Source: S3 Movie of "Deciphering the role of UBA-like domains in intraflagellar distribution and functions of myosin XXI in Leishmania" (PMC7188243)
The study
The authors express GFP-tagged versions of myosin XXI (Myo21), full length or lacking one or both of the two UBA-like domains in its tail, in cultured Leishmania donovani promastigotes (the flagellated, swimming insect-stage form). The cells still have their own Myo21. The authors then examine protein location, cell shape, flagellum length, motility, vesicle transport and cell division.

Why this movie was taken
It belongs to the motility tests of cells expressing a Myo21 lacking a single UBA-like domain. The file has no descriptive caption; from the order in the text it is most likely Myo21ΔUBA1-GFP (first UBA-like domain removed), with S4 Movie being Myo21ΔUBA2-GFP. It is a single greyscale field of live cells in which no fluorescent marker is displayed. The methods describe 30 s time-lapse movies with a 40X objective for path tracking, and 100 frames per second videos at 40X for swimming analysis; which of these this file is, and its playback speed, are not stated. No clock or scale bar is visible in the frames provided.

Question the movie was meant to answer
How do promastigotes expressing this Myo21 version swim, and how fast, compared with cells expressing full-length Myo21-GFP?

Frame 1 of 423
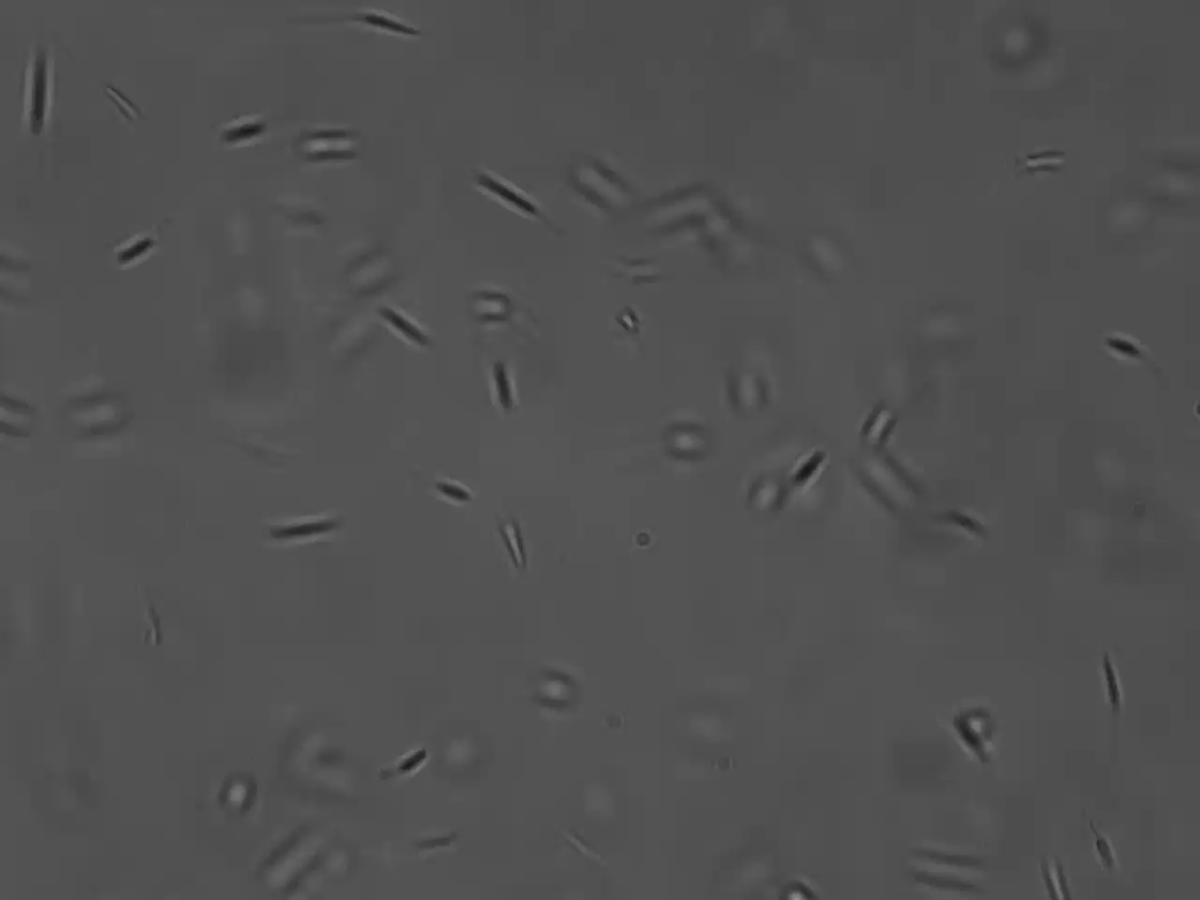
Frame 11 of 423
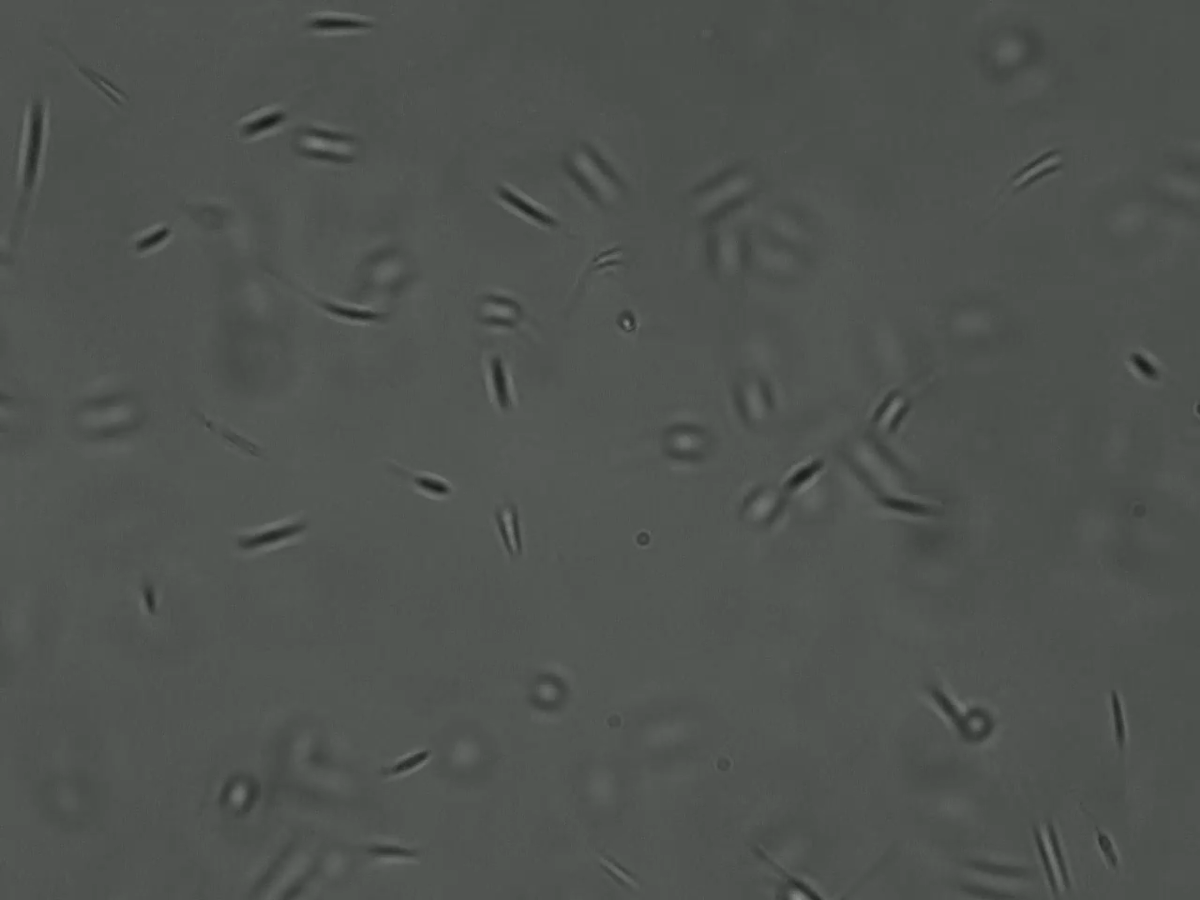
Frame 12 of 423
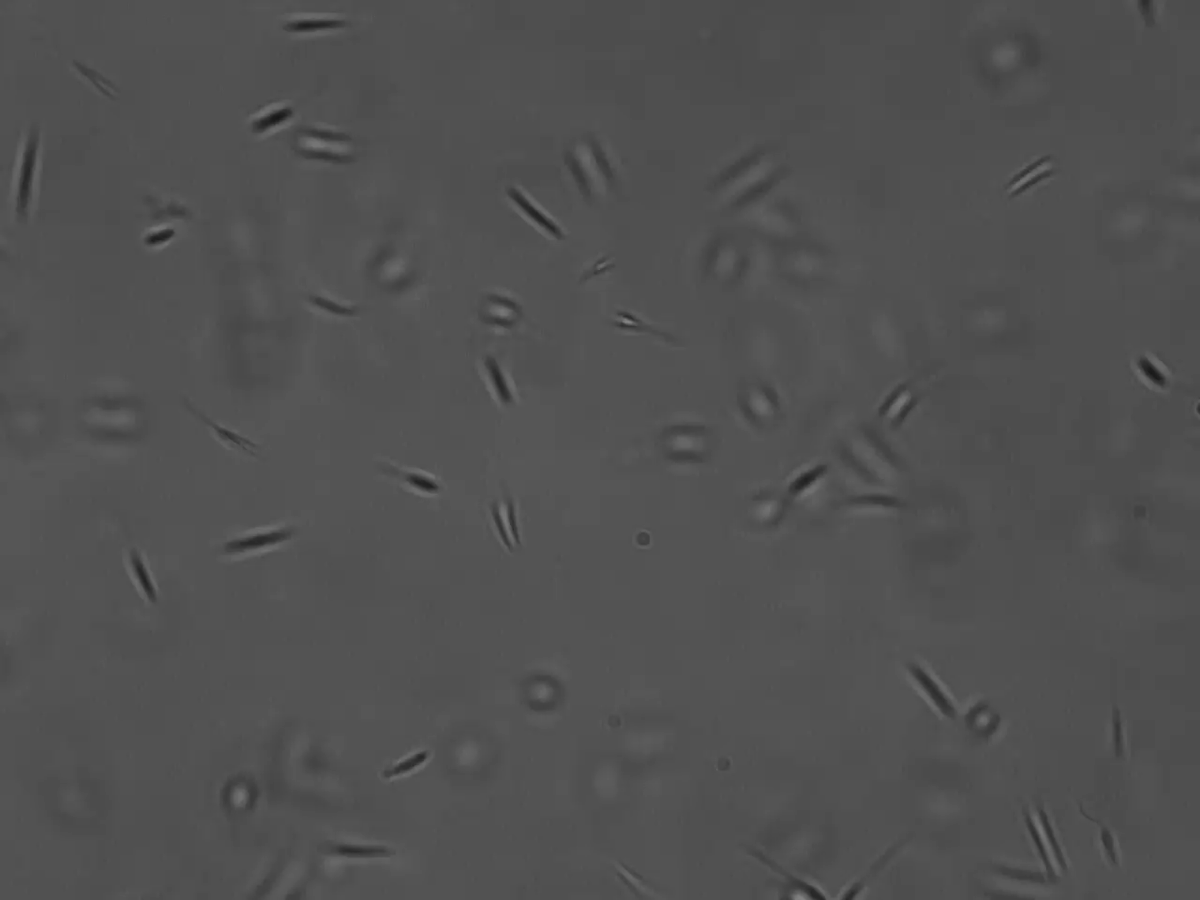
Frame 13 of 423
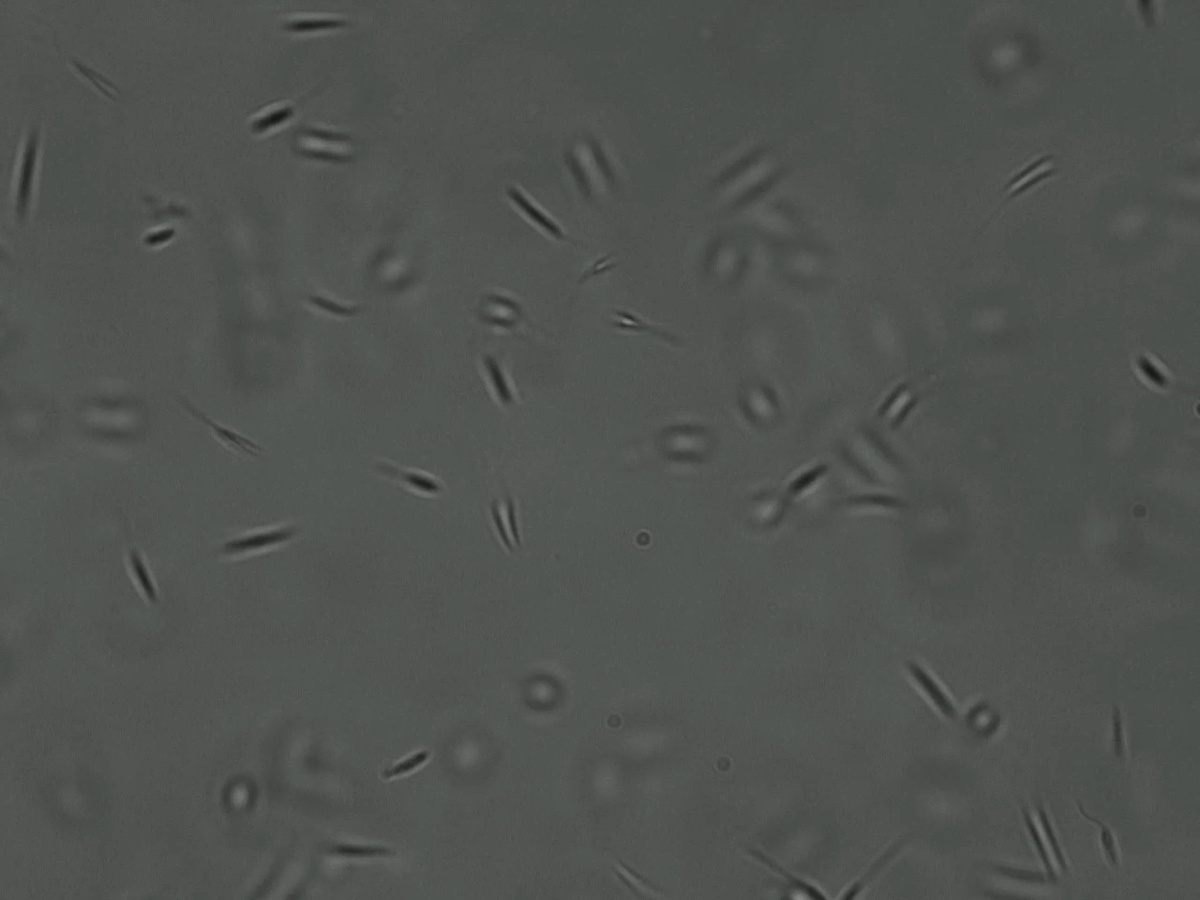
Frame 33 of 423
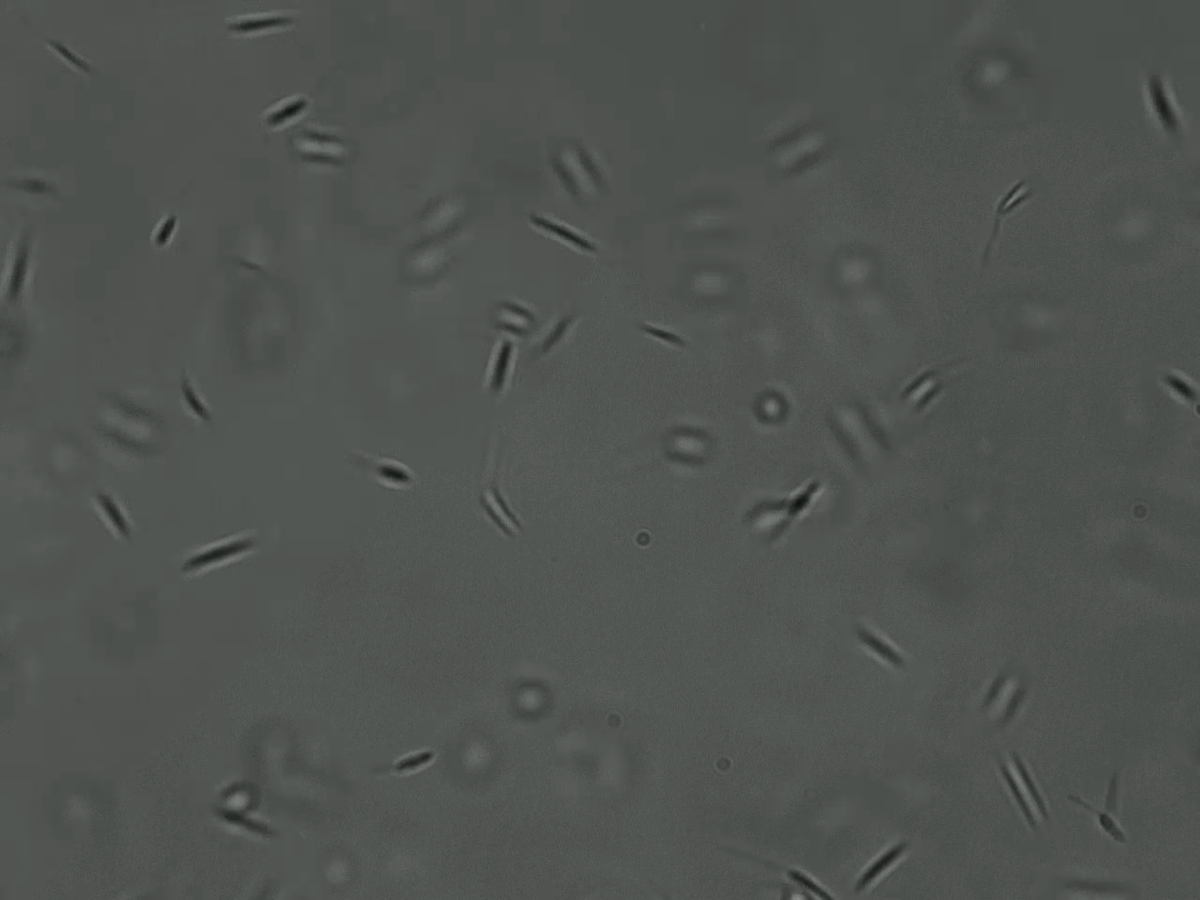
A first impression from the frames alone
One cell appears to loop with the same turning sense for the whole movie. The notes describe this cell only in pieces: creeping, swinging to a new heading, turning end-on, levelling out. Linked across the sheets, the pieces look like one continuous track. The cell moves leftward (1-54), turns downward (66-88), curves to the right and then up (108-193), becomes a small round end-on profile (205), leaves toward the lower left (229-313), and curves down and then right (325-422). By eye the projected heading rotates counterclockwise through more than one full turn, apart from the end-on step, where its sense cannot be read. Persistent turning of this kind would come from a constant asymmetry in the flagellar beat, a helical path seen obliquely, or circling near glass. Random tumbling should not keep one sense. Promastigotes of other Leishmania are known to swim on helical tracks, so this may be normal; whether the truncated Myo21 tightens the loop is unknown.

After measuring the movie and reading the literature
One parasite keeps turning the same way
One slow Leishmania cell out of 34 tracked in this movie turns mostly one way, in two curved arcs joined by a pivot whose direction cannot be read; shorter one-way turns also occur in cells with full-length myosin, and curved swimming was already described in Leishmania mexicana.

Two tests the causal claim needs, depth-resolved tracking and fast imaging of the flagellum, cannot be run on this file, and there is no untransfected movie. The turning sense at the end-on step cannot be read. Cause and mechanism are therefore untested; what follows concerns one cell.

A promastigote is pulled by its leading flagellum, so body axis, flagellum side and displacement should agree. In this cell they mostly do. About 40 distinct pictures exist among 423 frames, and the same stocky cell can be followed through all of them with no rival nearby; a second linker gave the same track.

The cell heads left, then bends downward, right and up, its axis turning 278 degrees counterclockwise. It almost stops, points along the line of sight, and reappears with its flagellum to the left. It then bends a further 122 degrees in the same sense. Small reversals of 3-13 degrees interrupt both arcs. The pivot fits +129 or -231 degrees. 'One continuous loop' overstates this: two counterclockwise arcs meet at a cusp and sum to 400 degrees without the pivot; neither alone is a full turn.

How unusual is it? It is the only one of 34 tracks here, and of 177 in four movies, to exceed 360 degrees. It was picked for that, and few tracks last as long (6 here; 43 in the other movies). Strong one-way turning (over 90 degrees, p < 0.05) occurs in 2 of 34 tracks here, 3 of 42 in full-length Myo21-GFP, 2 of 30 in S4 and 0 of 71 in S2. Regardless of size, p < 0.05 is met by 2 of 34 tracks here, about chance. Typical turning is no greater here than in the control (30 against 35 degrees over 11 steps). These counts speak against an effect of the missing UBA-like domain, although the tracker favours slow cells.

The best account, inferred, is curved swimming from small asymmetries of beat or body. The nearest paper, Wheeler 2017, reports curved L. mexicana paths modelled at 0.6 +/- 0.2 rad/s; if the movie spans 30 s, this cell turns 0.2-0.3 rad/s. Helical tracks and ciliary-type beats that rotate the cell are also known. A tilted helix is possible, but the focus signal is noisy and the turn-to-turn offsets uneven.

The source paper analyses speed, not turning, and its track plots show no matching path. The observation is partly real, ordinary in kind and uninformative about myosin XXI.

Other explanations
(1) Oblique view of a helix or tilted circle (about 17%). For: the body passes end-on, so motion is three-dimensional; most positions one turn apart are offset by about (76-104, 47-71) px. Against: some offsets are as small as (29, 26); the spacing runs from 16 to 27 images; that comparison assumes a counterclockwise pivot; heading explains only 35% of a noisy focus proxy. Needs 3D tracking, not available.
(2) Bouts of asymmetric base-to-tip beating that rotate the cell (about 6%). For: known mechanism; large jumps at 53-64, 75-86, 161-172. Against: forward displacement in most steps. Needs high-frame-rate video of the flagellum, not available.
(3) Circling at glass (about 3%). Against: end-on pose; simulations find no stable boundary accumulation. Glass position unknown.
(4) Bulk flow or vortex (about 1%): mean track step about 2 px per image, neighbours turn both ways.
(5) Passive rotational diffusion (under 1%, order-of-magnitude estimate only).
(6) Identity swap (about 2%): no candidate partner.
(7) Effect of losing a UBA-like domain: unsupported; see novel case.

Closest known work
Nearest: PMC5308837 (Wheeler 2017, opened): L. mexicana promastigotes follow curved, low-directionality paths; small asymmetries can give futile circular paths. Same: persistent turning of flagellum-led cells. Differs: species, large tracked populations. Left as new: only a single L. donovani transfectant example, no new principle.
PMC8238501 (opened): 3D holography; procyclic cells follow slow meandering helices, each track keeping one hand, no population bias. Differs: depth resolved.
PMC7595685 (opened): asymmetric base-to-tip beat of fixed polarisation rotates the cell. Differs: beat-level data.
PMC6615630 (opened): wild-type trajectories 'follow curving paths, with occasional changes in direction'. Differs: population mutant screen.
PMC6333917 (opened): boundary simulations, no stable accumulation.
Searches in checks gave no paper on Myo21 and turning.

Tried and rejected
Identity swap at 54-88 and 205: no partner found. Bulk flow: too small. Focus proxy as evidence for a helix: R2 0.35, unconvincing. Duplicate tracks: out-of-focus cells show two dark lines and had been tracked twice; removal reduced S3 from 40 to 34 tracks, S1 47 to 42, S4 32 to 30, S2 85 to 71. The S4 track of +193 deg in a check was such a duplicate and ended with an unreliable near-end-on jump; the kept track gives +128 deg. Handedness bias: net above 90 deg is 1 counterclockwise/2 clockwise in S3, 2/2 in S1, 2/0 in S4, 0/0 in S2; too few for a bias. The tracker follows mainly slow dark cells with steps below 36 px; fast swimmers are lost, so counts are not prevalences and one cell can still yield two successive tracks. Correction to my first version: the 253 deg window lies before the end-on step, not beside it.

